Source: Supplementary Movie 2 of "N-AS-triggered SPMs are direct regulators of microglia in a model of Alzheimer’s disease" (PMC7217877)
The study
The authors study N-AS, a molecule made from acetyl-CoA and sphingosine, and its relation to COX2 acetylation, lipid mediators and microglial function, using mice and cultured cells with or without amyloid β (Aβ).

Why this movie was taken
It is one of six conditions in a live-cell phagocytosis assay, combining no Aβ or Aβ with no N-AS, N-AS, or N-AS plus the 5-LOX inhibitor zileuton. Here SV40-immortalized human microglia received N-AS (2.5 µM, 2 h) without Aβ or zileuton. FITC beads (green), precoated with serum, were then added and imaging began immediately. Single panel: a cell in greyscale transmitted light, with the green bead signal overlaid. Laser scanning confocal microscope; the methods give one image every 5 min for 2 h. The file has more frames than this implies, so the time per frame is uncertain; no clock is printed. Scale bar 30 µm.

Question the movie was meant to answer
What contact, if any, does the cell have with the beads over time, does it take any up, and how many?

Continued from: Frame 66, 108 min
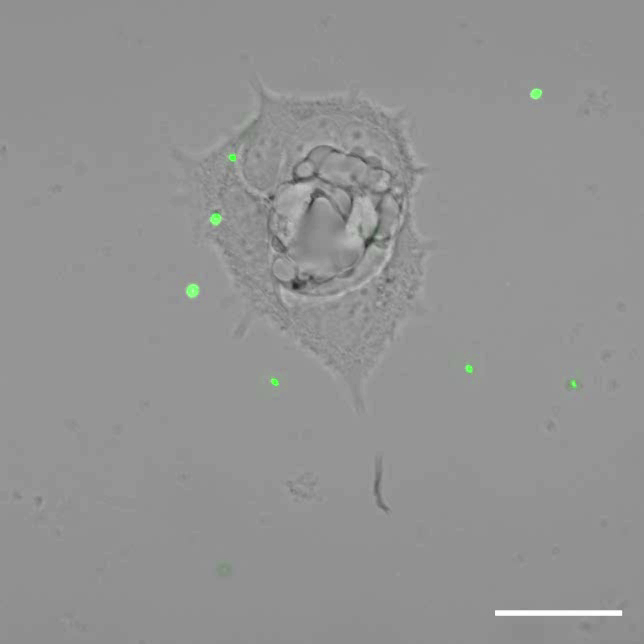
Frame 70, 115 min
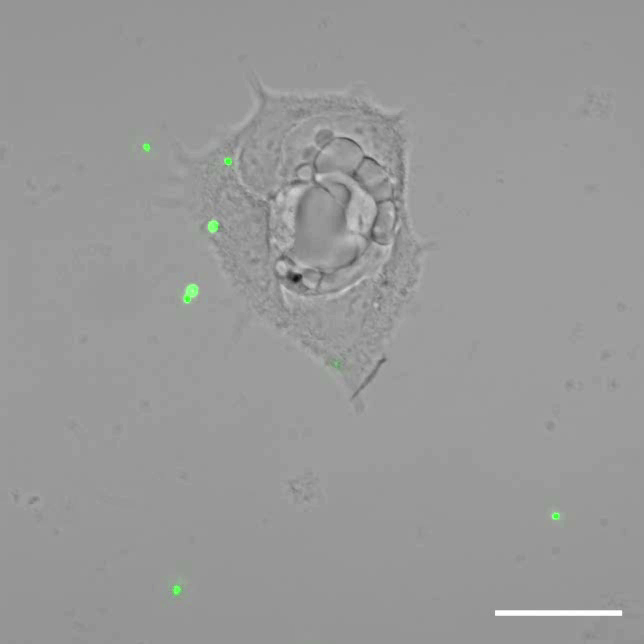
The microglial cell has let its first bead slide to the very edge, which weakens the best case for uptake. The bead moved nearly 2 µm, mostly along the flank, by 112 min and stayed there, now overlapping the margin with its dark granule on the inner side. After 100 min of retention without sustained inward transport, a surface-held bead fits at least as well as a peripheral phagosome, so my "probable uptake" should be read as firmly retained, engulfment uncertain. The second bead shifted only about 1 µm and is likewise retained but unproven.

A loose dark fibre touched the tail tip at 112 min and lay across the tail by 115 min, turning as it went, so it may be caught there or only drifting past. Faint FITC signal near the tail margin is probably an out-of-focus bead. Another bead joined the stationary one, which the cell still does not touch.

The flank opposite the beads began to withdraw, by about 3 µm along its half farther from the tail between 112 and 115 min. Its spikes and the arm largely retracted too, consistent with local contraction and transient actin-based probing. Small upper lobes gave way to larger rounded ones, up to about 11 µm wide, continuing vacuole remodelling without visible bead delivery.

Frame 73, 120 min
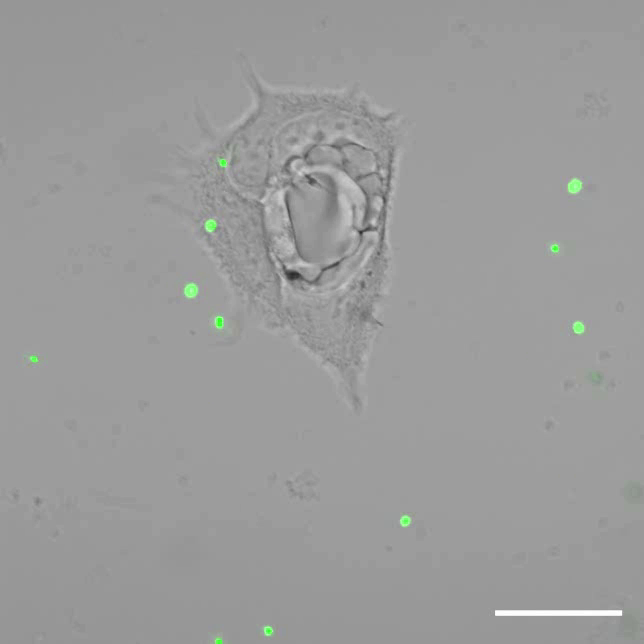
The microglial cell ends the two hours still holding only two beads, while it goes on drawing in the flank opposite them. Between 115 and 120 min that flank withdrew a further 2–8 µm, most near its middle, and straightened into a dark, taut edge, whereas fine spikes extended on the bead-holding side. The organelle cluster shifted 1–2 µm the same way, probably through actomyosin contraction on one side and actin protrusion on the other.

The first bead slid about 1.5 µm along the flank and back, and now sits just inside the margin. The second moved about 1.5 µm outward, abutting a spotted oval outline that shifted with it, so cell contents may be displacing it. That outline and another above the vacuoles are now clear, supporting at least two nuclei or one lobed nucleus beside the vacuoles. The upper lobes shrank again.

The fibre and tail FITC signal were gone by 117 min, so any adhesion was brief. The stationary bead remains uncontacted, and a new one beyond the flank is still free. Final count: two beads firmly retained, neither proven engulfed.

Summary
Phagocytosis of a bead requires receptor binding, actin-driven enclosure, then inward transport of the phagosome. This N-AS-treated microglial cell showed lasting retention, but not the later steps clearly. A marginal bead present at 0 min appeared inside the cell outline by 13 min. A second reached the same flank at 40–42 min and stayed. The first gained depth at 55 min, partly because the flank spread past it, and moved inward at 65 min, but slipped back each time. A dark granule beside it changed sides repeatedly, so the bead was probably turning with debris attached. By 120 min both beads lay close to the bead-side margin. Other contacts, at the tail, leading edge and opposite flank, were brief.

Meanwhile the cell spread and flattened: its footprint nearly doubled, from roughly 1,500 to 2,900 µm² by 112 min, as its thick dark rim thinned. It elongated from about 45 to 70 µm including its tail, mostly by 42 min, while extending and withdrawing processes, probably actin-based probes. From about 115 min the flank opposite the beads withdrew by several micrometres, consistent with contraction. Large compartments in the cell centre repeatedly swelled, regrouped and shrank. Oval outlines, probably nuclear, became clear from about 80 min. The file holds only 44 distinct images, which at the stated 5 min interval would span over 3.5 h, so all times and speeds are approximate.

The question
The cell touched several beads briefly and retained two; definite uptake is zero, possible uptake up to two. The movie answers contact clearly and uptake only partly. The 0 and 13 min frames show the first bead moving from the margin to inside the outline; it was lost from sharp view between, though the dark particle beside it before and after favours the same bead. Frames at 42, 70, 95 and 120 min show two beads kept while free beads came and went. Inward movement at 65 min favours uptake; the slide to the edge by 115 min weakens it. In macrophages, 3 µm phagosomes usually run steadily to the nucleus while 2 µm ones often pause (PMC5719076); beads here look 2–3 µm, so the stalling is unusual if they were inside, but the possible nuclei lie beside them, so it is not decisive. A bead passing over the cell at 67 min shows that overlap cannot prove engulfment. The single untreated cell followed in the companion movie touched beads without keeping any, but one cell per condition cannot reveal an N-AS effect.

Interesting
First, the large compartments were present at 0 min and kept remodelling without visible bead delivery. They could be swollen endolysosomes or macropinosomes, reflecting cell stress, the cell line or N-AS; the untreated companion cell had none this large. Alternatively the whole lobed, granular cluster could be another cell taken up earlier and still blebbing: cell-in-cell structures have a large vacuole and a crescent-shaped host nucleus (PMC10907354), and here the possible nuclei curve around the cluster. I favour vacuoles only moderately. Fluid-phase dextran, LAMP1 and DNA labelling, and vehicle-treated cells would test this.

Second, both retained beads were held on the same flank, then drifted outward as it spread, whereas contacts elsewhere failed. This could mean locally enriched receptors or a stickier surface, or for the first bead its attached debris, but two beads may be chance; confidence is low. Contact maps across many cells, receptor blocking, z-stacks and quenching of external FITC would separate local binding from engulfment.

Third, two spotted oval outlines, and a fainter third beneath the first bead, lay beside the vacuoles late on. They could be several nuclei, or one lobed nucleus deformed by the cluster. Confidence is moderate that they are nuclear, low on number. A DNA dye with lamin staining in z-stacks would decide.

